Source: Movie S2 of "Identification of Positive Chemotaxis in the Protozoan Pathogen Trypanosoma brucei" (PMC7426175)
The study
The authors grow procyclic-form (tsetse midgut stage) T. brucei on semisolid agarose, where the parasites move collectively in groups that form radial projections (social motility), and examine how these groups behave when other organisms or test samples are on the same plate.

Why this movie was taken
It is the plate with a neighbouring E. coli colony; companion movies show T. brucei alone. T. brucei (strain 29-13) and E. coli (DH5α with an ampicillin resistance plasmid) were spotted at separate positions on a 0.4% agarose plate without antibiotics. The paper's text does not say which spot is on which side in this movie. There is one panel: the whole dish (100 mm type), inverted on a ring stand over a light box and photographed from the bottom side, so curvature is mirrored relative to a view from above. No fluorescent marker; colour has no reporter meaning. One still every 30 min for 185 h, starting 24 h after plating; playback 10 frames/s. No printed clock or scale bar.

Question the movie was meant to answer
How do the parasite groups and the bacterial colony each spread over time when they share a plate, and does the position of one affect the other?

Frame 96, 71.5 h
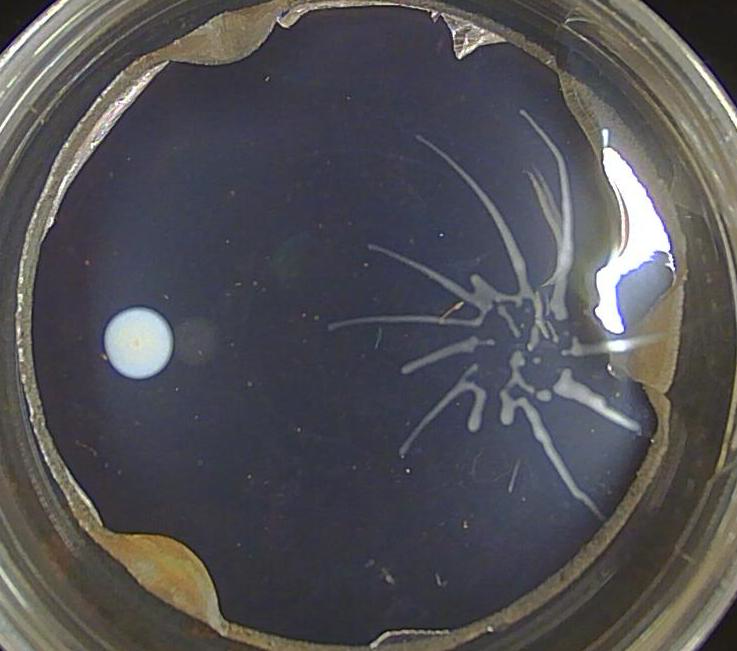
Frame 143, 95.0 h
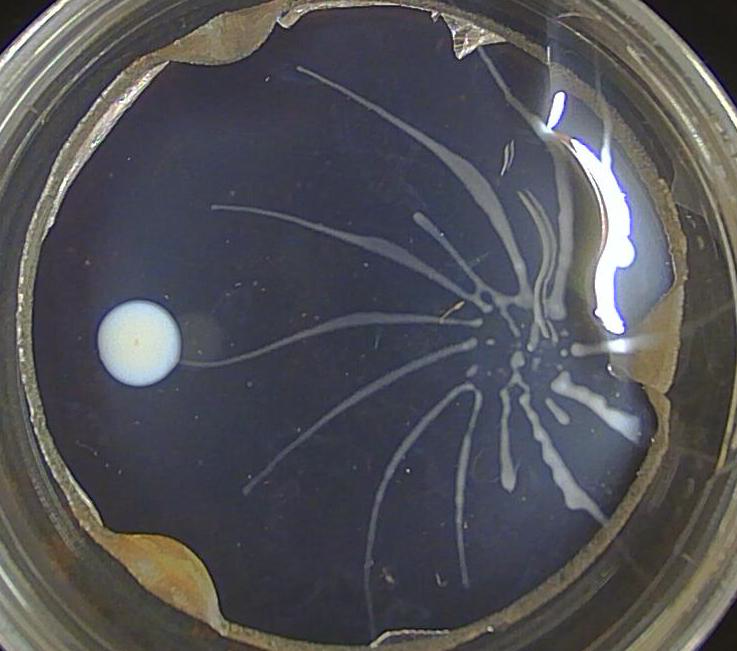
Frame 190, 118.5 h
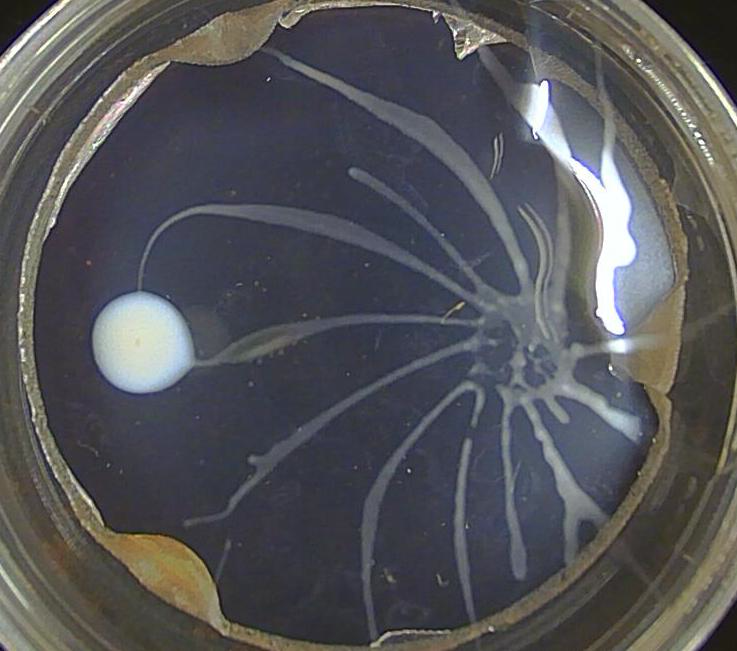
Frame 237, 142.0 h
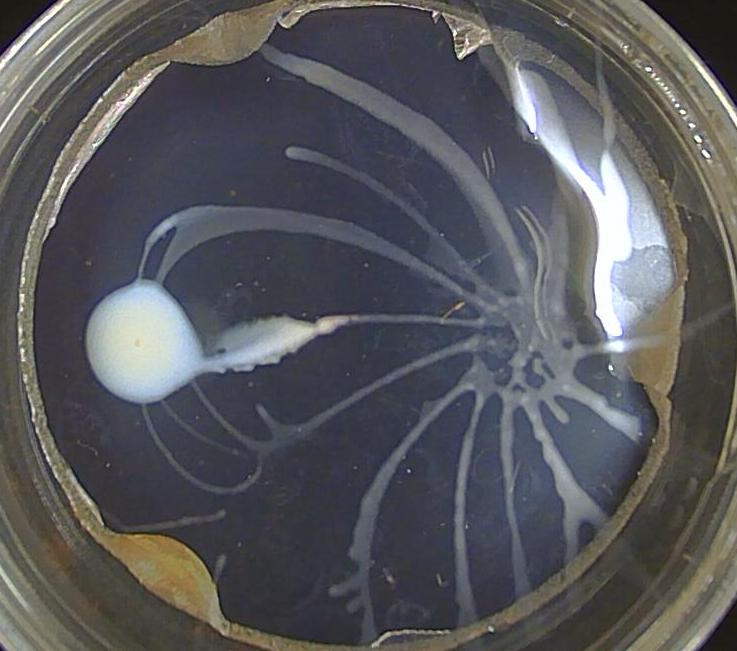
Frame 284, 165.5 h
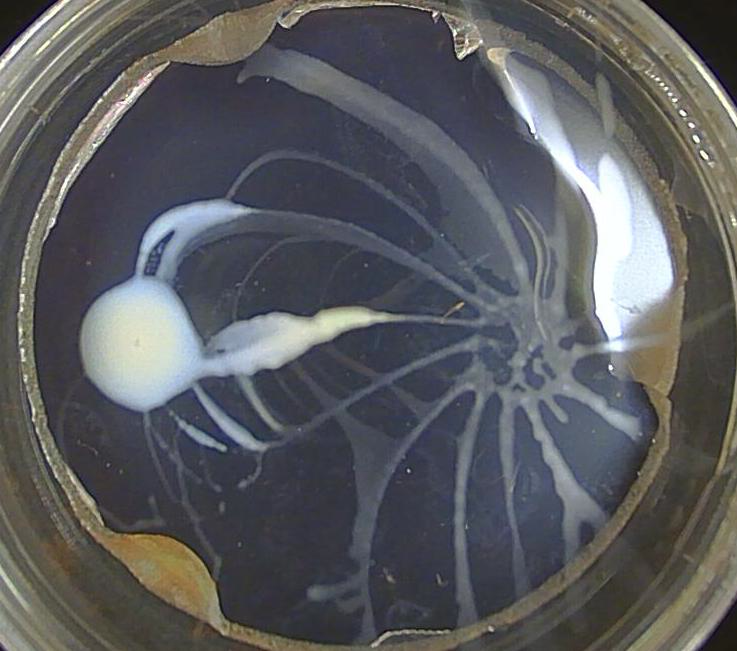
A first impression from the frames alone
Parasite arms leave their courses and converge on the bacterial colony from several directions. Seen: the first arm bends against the shared curvature into the colony, the second hooks about 90 degrees into it, and sprouts from an arm that had passed by turn back to the same target. Far-side arms show no such turns. Inference: opposite turning directions with one endpoint argue against chirality or chance and for a diffusible bacterial attractant sensed collectively. The companion parasite-only plates described in the notes lack this convergence. Gel wetness or slope is not excluded.

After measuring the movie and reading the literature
Parasite arms turn and converge on bacterial colony
On a plate shared with E. coli, two of the three colony-facing arms of trypanosomes bent into the bacterial colony and three later side sprouts joined them, which is the attraction the source paper itself reports from this same movie.

Trypanosome groups on agarose advance as arms that curl in a shared direction. Do they leave that course for the E. coli colony? Of three colony-facing arms, two did. Arm 1 bent about 31 degrees clockwise, against the curl, and touched the colony near 90 h. Arm 2, heading past, hooked 85-90 degrees counterclockwise and entered from above near 109 h. Both sped up on approach. Three of four later outgrowths also reached it, two of them curving into its underside at about 126 and 136 h. Frame checks show no splices and only small apparent shifts.

Two of seven tracked events went the other way, both from arm 3. It came within 144 px of the colony, did not turn, and kinked away at 97-100 h; its stump regrew sideways. Movie S3, without bacteria, shows a similar kink, break and regrowth, and another arm reversing its curvature. So turning against the curl is not by itself evidence of attraction, contrary to the first reader. Arm 1, too, never aimed exactly at the colony centre. What goes with bacteria is the shared endpoint. In Movie S4, with the colony on the opposite side, three of five colony-side arms reached it by eye; tracking confirms the turn of two and the unchanged course of a low arm, and fails close to the colony. Two of two parasite-only plates have no common target.

The best explanation is attraction to a diffusible product of live E. coli. The movies show convergence only. Diffusion and the need for growing cells rest on the paper's controls: no significant response to filter paper, lid-grown bacteria or hypotonic lysate, repulsion by boiled lysate and killed cells, attraction across a 0.2-um filter. Collective sensing and the identity of the cue are untested here; alkali is a candidate, because Shaw et al. show pH taxis.

This is the central result of the source paper, made from this movie. Fig. 1C shows the same turns, Fig. 3 and Table 2 track the same two arms and two sprouts, and the text describes branches moving directly toward bacteria. Nothing essential is new. What remains is one arm that ignored the colony at 144 px while its sprouts responded later from 114-120 px. Distance and time are confounded, and an S4 arm turned from farther in pixels, so a sharp range limit is only a weak possibility.

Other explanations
- Chance, chirality or edge steering: explains kinks and S-bends. In parasite-only S3 one arm goes from -127 to -144 deg, and another kinks to -84 deg, is cut off and regrows at about -140 deg. It does not explain 5 of 7 and 3 of 5 endings on the colony. Under 3% for the convergence; likely for arm 3's kink.
- Physical disc, wetness or slope: no significant response to filter paper; S4 colony is on the other side. This plate's wetness was not measured. About 3%.
- Parasite repellent easing in open agar: may set when arms branch (paper), but does not explain sprouts aiming at the colony. A contributor.
- Alkali from E. coli (pH taxis, PMC8807625): a possible identity of the cue, untested here.
- Faster growth: the paper argues against it, 22.6 mm in 20.5 h, less than one doubling.
- Repulsion of arm 3 by bacteria: the bend is real, but a similar kink occurs without bacteria in S3. About 5%.

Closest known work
- PMC7426175 (opened; the source, and the nearest): same movie, finding and inference, plus controls. Left over: arm 3 passing by, and S3's reversals.
- PMC8807625 (opened, passages; Shaw 2022): projections reorient to alkali and away from acid through cAMP signalling; cites bacterial colonies as attractants. Differs: chemical spots, not E. coli.
- PMC2813273 (opened, passages; 2010): projections halt or divert to avoid other parasites within 0.5-1 cm. Opposite sign.
- PMC9481589 (not opened, abstract only): CARP3 needed for social motility.

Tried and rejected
- Arm 3's bend as bacterial repulsion: not supported; S3 shows the same kink, break and regrowth.
- Counting arms through a matched empty circle: about one arm in each of S1 and S3 crosses it and runs on, so entering a circle is a weak test (placement approximate).
- Path arrival times for arm 2 and sprout 2b: failed as the arm thickens; replaced by difference tracking and by eye.
- S4 automatic tracking: failed for the upper-middle arm near the colony and for the upper arm's late approach, where it locked onto the growing colony; those rest on a check by eye.
- The faint disc as a second source: arms cross it without reacting.

